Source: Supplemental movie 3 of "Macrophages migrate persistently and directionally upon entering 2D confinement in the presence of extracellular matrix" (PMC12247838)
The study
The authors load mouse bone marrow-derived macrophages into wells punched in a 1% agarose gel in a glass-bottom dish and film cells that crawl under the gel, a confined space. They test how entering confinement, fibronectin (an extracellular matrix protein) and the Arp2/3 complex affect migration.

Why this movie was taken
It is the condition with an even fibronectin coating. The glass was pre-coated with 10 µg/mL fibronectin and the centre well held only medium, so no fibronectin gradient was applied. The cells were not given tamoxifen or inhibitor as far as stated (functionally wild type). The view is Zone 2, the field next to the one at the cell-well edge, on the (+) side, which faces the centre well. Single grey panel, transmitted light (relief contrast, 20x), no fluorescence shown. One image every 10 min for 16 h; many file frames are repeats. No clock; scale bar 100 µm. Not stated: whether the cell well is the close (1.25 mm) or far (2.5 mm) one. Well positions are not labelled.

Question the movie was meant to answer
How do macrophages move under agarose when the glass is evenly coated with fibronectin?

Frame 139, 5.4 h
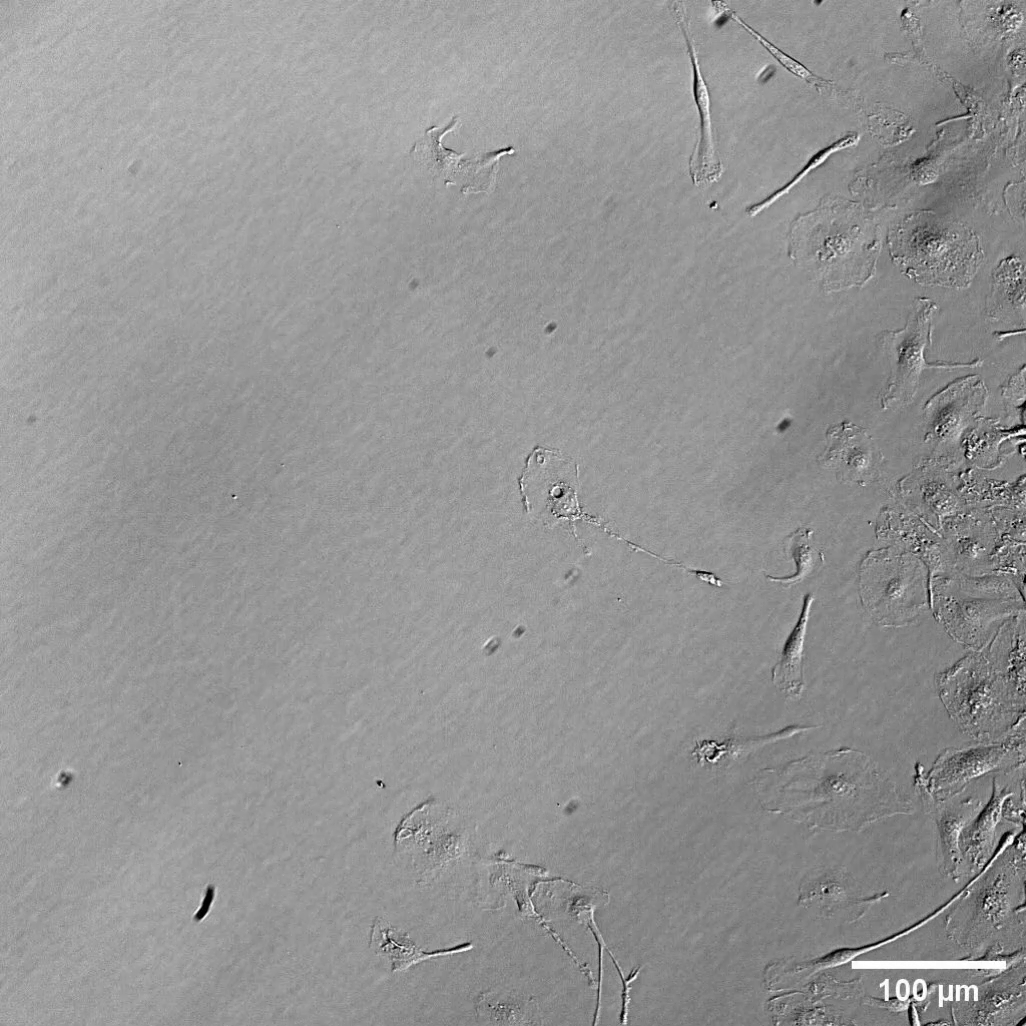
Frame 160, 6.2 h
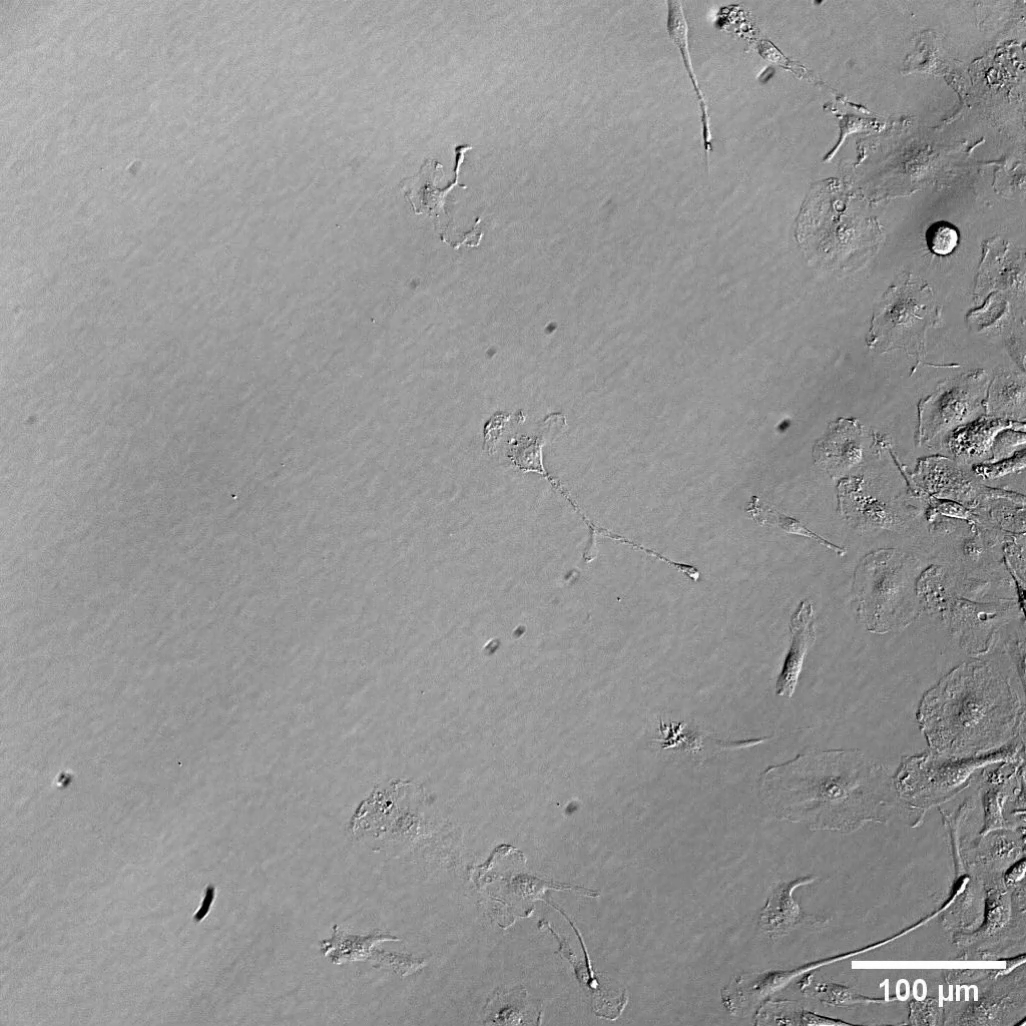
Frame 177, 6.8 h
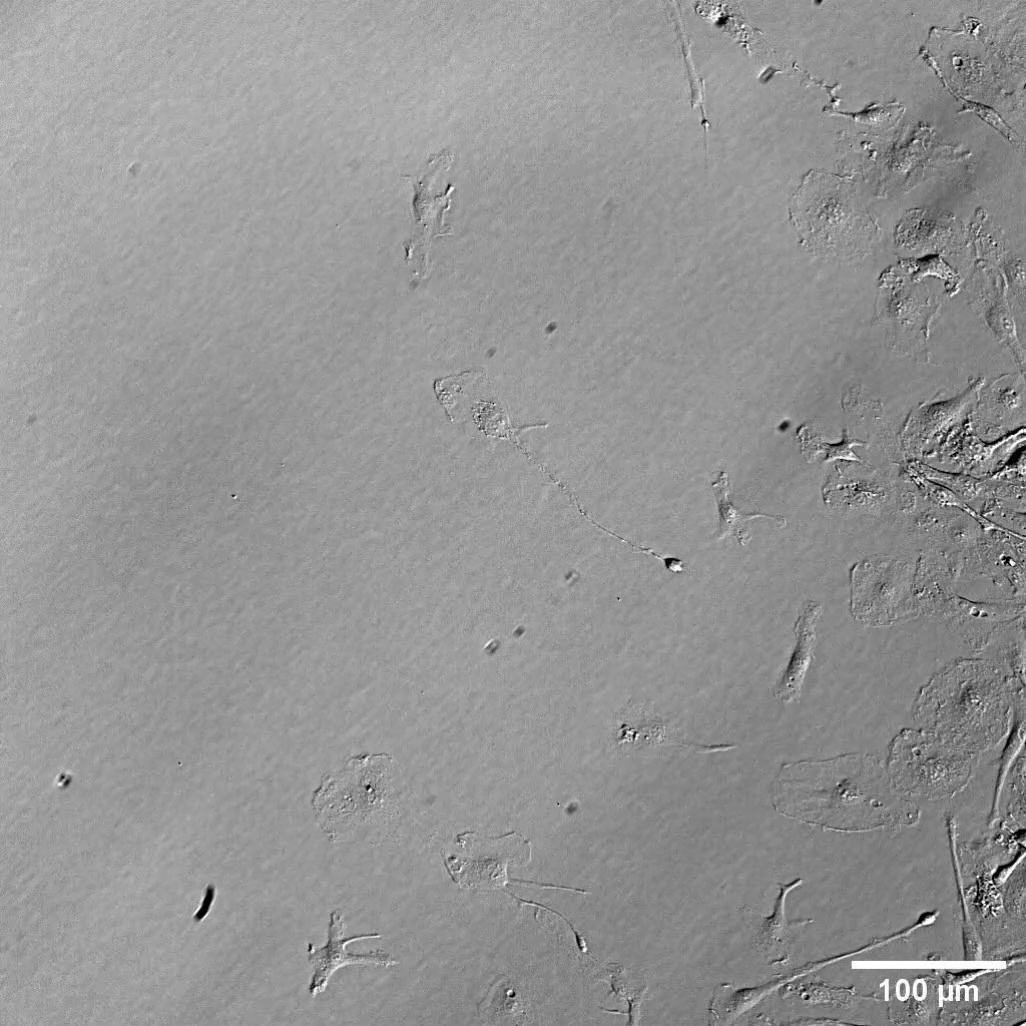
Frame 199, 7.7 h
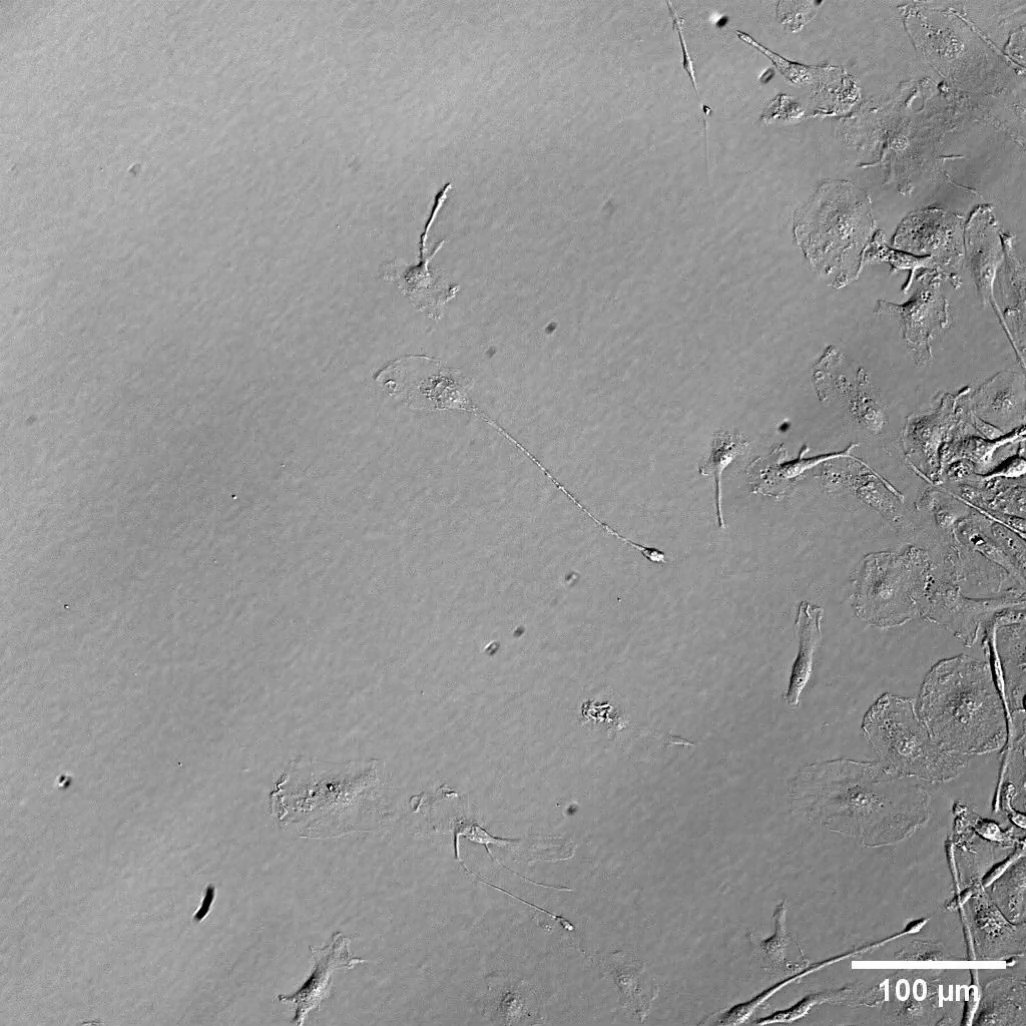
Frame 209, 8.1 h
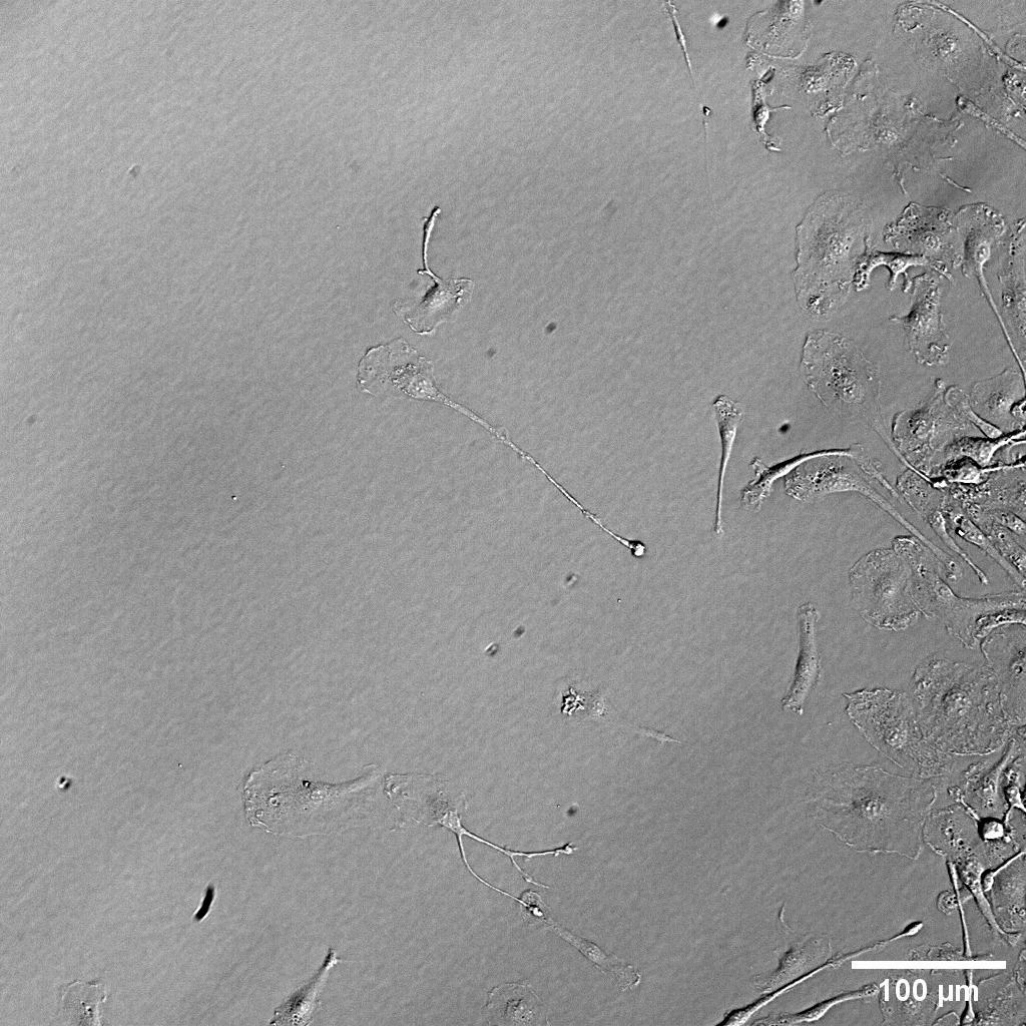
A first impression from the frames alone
One advancing macrophage repeatedly crumples and re-spreads for about ten hours, and nearby cells do not. Seen: the whole anterior sheet bunches into dense refractile lumps (for example 4.5, 5.4, 6.2-7.3, 10.0 and 12.3 h) and re-spreads as a smooth lamella, while the cell still gains ground. The notes count about twenty cycles, roughly every half hour. The leading cell migrates at the same time without comparable cycles, so a field-wide disturbance is unlikely. Established: contractile actomyosin pulses and calcium-triggered retractions exist in other cells. Inference: this cell may have an excitable contraction cycle, perhaps driven by gel load. Sampling at 10 min may alias a faster rhythm.

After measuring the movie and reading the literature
One macrophage's front repeatedly crumples and re-spreads
One of four tracked mouse macrophages crawling under a gel repeatedly bunched its thin front sheet into dense ridges and flattened it again, about twenty times and without a provable rhythm, while at least one untracked cell did the same briefly.

What cannot be said comes first. No actin, myosin, calcium or gel-height signal exists for this cell, so the cause is untested. A regular rhythm was tested and not supported. The claim that neighbours do not crumple came out too strong.

What is seen: one macrophage leaves the crowded border and crawls left under the gel. For about nine hours its front switches between a thin smooth sheet and a smaller pad of tight, high-contrast ridges. With one image per 10 min, a texture score gives 20 bouts in 73 images, mostly one image long, the longest about 40 min. The front covers less area when ridged (1296 vs 1564 square micrometres in 28 and 33 serial images of this one cell), and its edge roughly stalls on the way in and advances on the way out. Stage shift, debris sharpness and border texture do not follow the bouts.

Rhythm: gaps between onsets average 35 min but range from 20 to 120; the sequence fits random switching (z = 1.2) and the spectral peak is not above shuffled data (p = 0.11). A negative lag-1 correlation leans the other way but is biased by detrending. At this sampling, events may be missed or merged.

Uniqueness: by eye, 1 of 4 tracked cells cycles its whole front. The score threshold does not reproduce that: two of the three comparison cells exceed it in 52% and 44% of images, against 40% for this cell, because of vesicles, tails and edges; only the spread of the score separates it. An untracked cell at lower left crumples its whole front and re-spreads, and one cell in 1 of 4 other movies examined shows three ridged images. Absence elsewhere is not established.

The most economical account is lamella collapse into dorsal-type ruffles followed by renewed protrusion. The source paper shows such ruffles in an unconfined macrophage and actin puncta in a confined one, so either this cell is less confined or ruffling can occur under the gel. The nearest paper opened, from the same laboratory, describes protrusion and retraction in macrophages on the same fibronectin dose, with premature front collapse when Phactr4 is lost. A contraction cycle is not excluded; the paper's blebbistatin result concerns speed and direction.

What is left as new is narrow: a single cell that stays collapse-prone for hours and still advances. Fast imaging of actin, myosin and a fluid-phase dye in many cells, scored blind, would decide whether it matters.

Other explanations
1. Excitable actomyosin or calcium contraction with a preferred period. For: area falls, the whole sheet is involved, lag-1 autocorrelation -0.31. Against: onset gaps fit memoryless switching. Myosin and calcium untested; a faster rhythm could be aliased. About 15%.
2. The cell is weakly confined and ruffles like an unconfined cell. For: the paper links dorsal ruffles to lack of confinement. Against: it crumples along a path of about 300 um, so a purely local gap is unlikely. Gel height untested. About 12%; can coexist with the main explanation.
3. Blebbing of a stressed cell. For: refractile lumps. Against: smooth rims return and it keeps migrating; bleb-like fronts in Supplementary Fig. 6 look different. About 6%.
4. Focus, stage or file artefact: not supported. About 2%.

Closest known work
Nearest opened: PMC12132572 (keyword passages). Macrophages on 10 ug/mL fibronectin; control cells make large protrusions then slow retractions; Phactr4-depleted cells cycle more often and the leading edge often collapses prematurely. Same: macrophage, fibronectin, repeated protrusion and collapse. Differs: 3 s sampling over 5 min, no gel in the passages read, and collapse goes with poor migration, while this cell keeps advancing. Left as new: only the long duration (about 9 h) in one cell that still advances under a gel.
PMC12247838 (source, opened): dorsal ruffles vs puncta, no time course.
Not opened, abstract openings only: PMC8355319 (macropinosomes from colliding ruffles), PMC4823870 (constitutive macropinocytosis in macrophages), PMC5481797 (circular dorsal ruffles as bistable fronts), PMC6705860 (actin waves in crawling microglia).

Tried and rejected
First hand-tracked comparison (a check controls) was off by the 26 px sheet header; a check replaces it. The threshold of 9 was chosen after seeing the trace and fails to separate the target from two of three tracked neighbours (28/54 and 22/50 frames above it vs 29/73). Automatic detectors mostly returned tails, crossings, granular bodies and debris, scored many non-target patches above the target, and cannot prove absence; a check's numeric printout was lost. First segmentation crashed, redone in a check. A fixed 30-min cycle was tested and not supported.

